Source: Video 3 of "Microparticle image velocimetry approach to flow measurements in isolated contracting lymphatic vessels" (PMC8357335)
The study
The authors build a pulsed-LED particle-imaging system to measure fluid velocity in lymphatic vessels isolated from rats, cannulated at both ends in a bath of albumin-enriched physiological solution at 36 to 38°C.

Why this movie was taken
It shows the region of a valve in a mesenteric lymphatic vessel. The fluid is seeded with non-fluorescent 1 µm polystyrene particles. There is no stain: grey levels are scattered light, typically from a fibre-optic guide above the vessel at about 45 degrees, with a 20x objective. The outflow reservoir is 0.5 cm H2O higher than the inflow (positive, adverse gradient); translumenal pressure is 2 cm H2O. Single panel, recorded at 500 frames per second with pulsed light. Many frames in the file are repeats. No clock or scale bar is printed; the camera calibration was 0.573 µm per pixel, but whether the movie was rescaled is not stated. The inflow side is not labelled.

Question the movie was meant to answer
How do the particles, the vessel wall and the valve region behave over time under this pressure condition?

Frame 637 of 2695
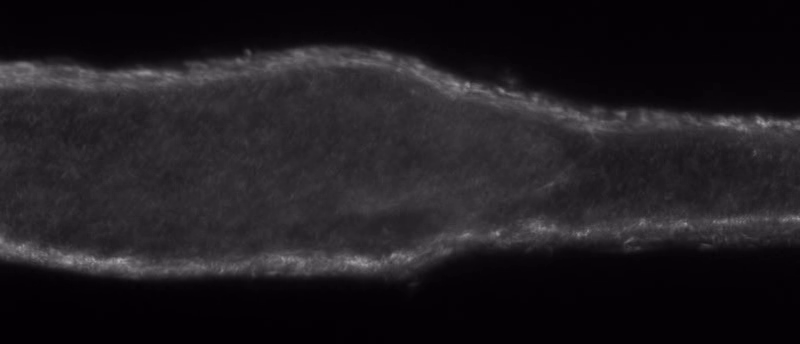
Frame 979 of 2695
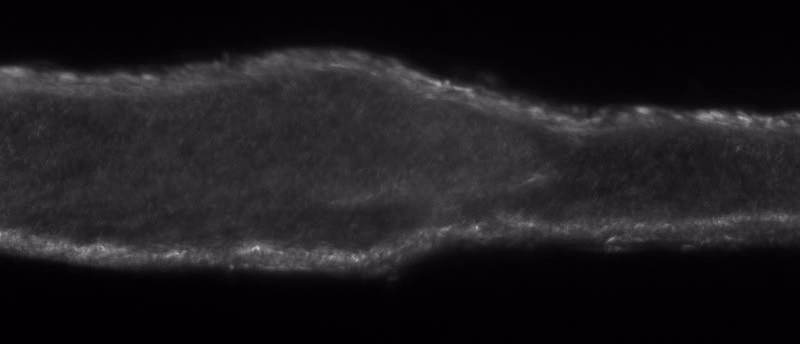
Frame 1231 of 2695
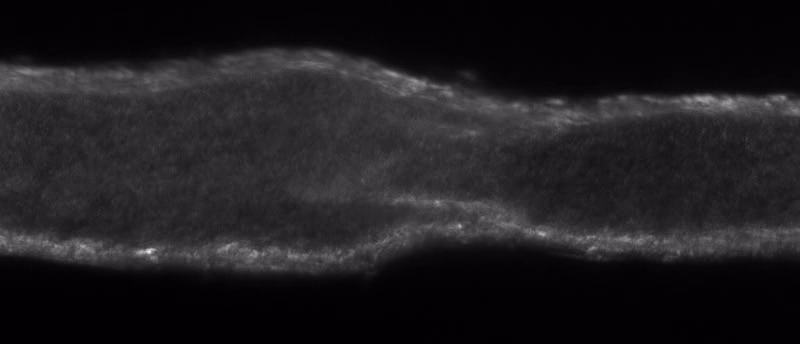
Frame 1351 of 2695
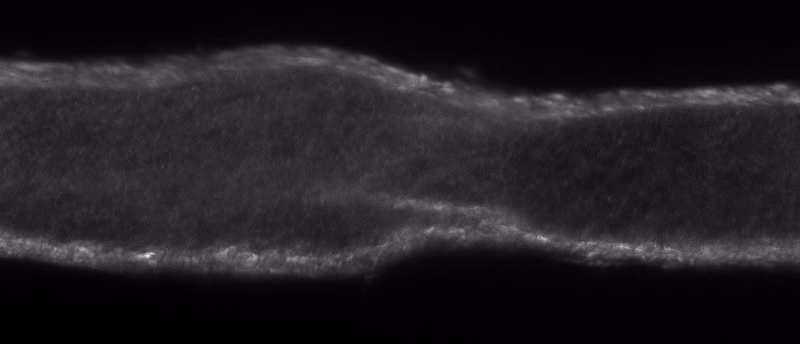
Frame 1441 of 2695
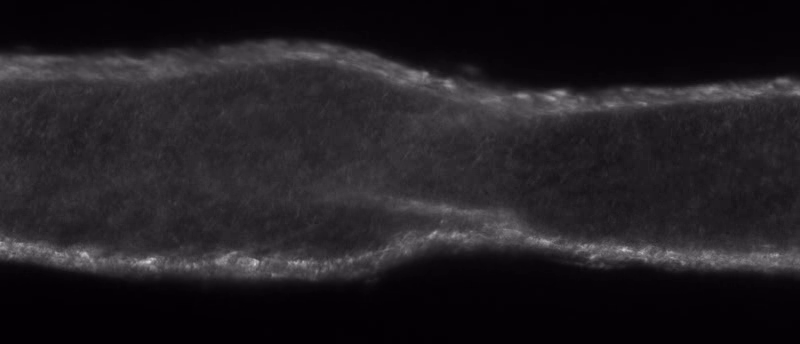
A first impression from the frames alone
The bulge's holding phase may be an isovolumetric relaxation sealed by a second, unseen valve downstream. After forward ejection ends, the bulge holds its width and its particles hardly move relative to the wall, while the narrower segment already widens and refills. The notes read this as bulge muscle relaxing later. Another reading is that bulge muscle is already losing tone but cannot widen, because the visible leaflets are shut and a valve beyond view blocks return from the higher outflow. Falling pressure in a trapped volume would open the visible valve by suction, and the fast inflow would follow. The frames show no flow back from the downstream end, although an adverse reservoir should drive it if that end were open. Diameter would then be a poor clock for muscle relaxation in this segment.

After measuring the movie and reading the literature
Lymph vessel may relax sealed between two valves
In one recorded beat of one rat lymph vessel pumping against a higher outlet pressure, the bulge stops ejecting, lets a little fluid slip back and then nearly holds its volume until the upstream valve opens; this would fit relaxation around trapped fluid, but the pressure and the second, downstream valve it needs were not seen.

What is missing comes first: nobody measured pressure, calcium or tone here, and the downstream end is out of view. The hold is seen; its cause is not. Everything below rests on one beat of one vessel per condition.

A lymphatic segment should, like a heart chamber, have a moment when it relaxes with both valves shut. The first reader proposed that this movie shows one. Leaflet orientation and flow place the narrow right segment upstream and the bulge downstream of the visible valve. Both contract. The bulge then stays at 0.565-0.572 of its resting volume from frame 851 to 1201, while the upstream segment refills from 0.44 to 0.65.

Particles add detail that width lacks. Ejection decays, reverses to +0.32 px per step at 880-960, then becomes a slow forward creep. So there is some flow back, contrary to the reader, and it stops: reflux, then none, is how a valve closes. Yet the creep carries about 4% of the visible chamber leftward before opening, into unseen vessel or through the outlet. The hold is thus nearly, not strictly, isovolumetric.

At about 1160-1190 the visible valve opens; bulge widening and fast forward flow follow. Opening requires bulge pressure below upstream pressure although the outlet reservoir is higher, so something must isolate the bulge from the outlet. A valve is the natural candidate, but a constriction or contracting neighbour would look the same.

SD002 appears to show the same vessel with the gradient reversed. Its upstream segment has nearly the same early timing, but its near-constant bulge volume lasts about 224 frames rather than 450, and the bulge refills at 1081-1085 rather than 1211-1296. Near-zero flow still occurs at 880-1020, so load lengthens the phase; it does not create it. A twitch prolonged by load could do the same.

Two further tests were weak. Flow jitter falls about fivefold in the hold, as uncoupling from the outlet would predict, but wall vibration falls too and SD002 jitter halves. Leaflets recede little beyond wall motion, so falling pressure is not demonstrated.

The source paper cites this movie only for recirculation, and its Figs 3 and 8-11 plot no such hold. The mechanism is known: PMC5608746 measured post-contraction suction opening the inlet valve and described a very short both-valves-closed state. What is left is a visible, longer example under adverse load: a new case of a known kind.

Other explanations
1. Bulge muscle relaxes later and holds tone to about 1200; no seal. For: volume and width alone cannot tell, and load may prolong a twitch. Against: upstream timing is the same in both movies while bulge refill shifts by 130-210 file frames; backflow stops; filling follows valve opening. One beat per condition cannot exclude it. About 0.25.
2. Outlet end open with slow ejection against remaining tone. For: creep of -0.5 to -0.9 and about 4% volume loss. Against: it follows a reversal, and the visible valve could not open with the bulge at outlet pressure. About 0.1.
3. A downstream constriction, or a contracting neighbour lymphangion, blocks return instead of a shut valve. Same kinematics; not separable here. About 0.13.
4. Artefact (wall drift, repeated frames, compression). Drift was subtracted; repeats cannot reverse flow or hold one segment only. About 0.02.

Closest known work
PMC5608746 (Jamalian 2017; opened) is nearest: isolated rat mesenteric chains (N=5) with servo-null pressure. After contraction, pressure falls 0.9-1.5 cm H2O below inlet and this suction opens the inlet valve; the outlet valve is shut during suction; the model has a both-valves-closed isovolumetric state, 'very short'. Same: the whole mechanism. Different and left as new: one valve under an adverse gradient with particle flow visible, a hold about twice as long as in the favourable-gradient beat, and small backflow before it. All from one beat each.
PMC8595193 (opened at passages): model reproduces pressure below inlet and suction filling; passages seen give no plateau.
PMC10692214 (opened at passages): lymphangion model; passages seen do not treat this phase.
PMC6650476, PMC4742072: listed in searches, not opened.

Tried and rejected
My earlier statement that the hold is absent in SD002 was narrowed: SD002 has a shorter near-zero-flow interval. Fixed-row leaflet tracking jumped between textures; threshold contour plus wall tracking gave only weak excess recession. Raw Levene test of jitter (left p=3e-5, right p=1.0) is not relied on, because right-side data carry a trend and stage vibration also fell. PIV (particle image velocimetry) beyond +/-24 px was discarded. Real-time durations were not computed: no clock, repeated frames. SD001 rejected as a test.

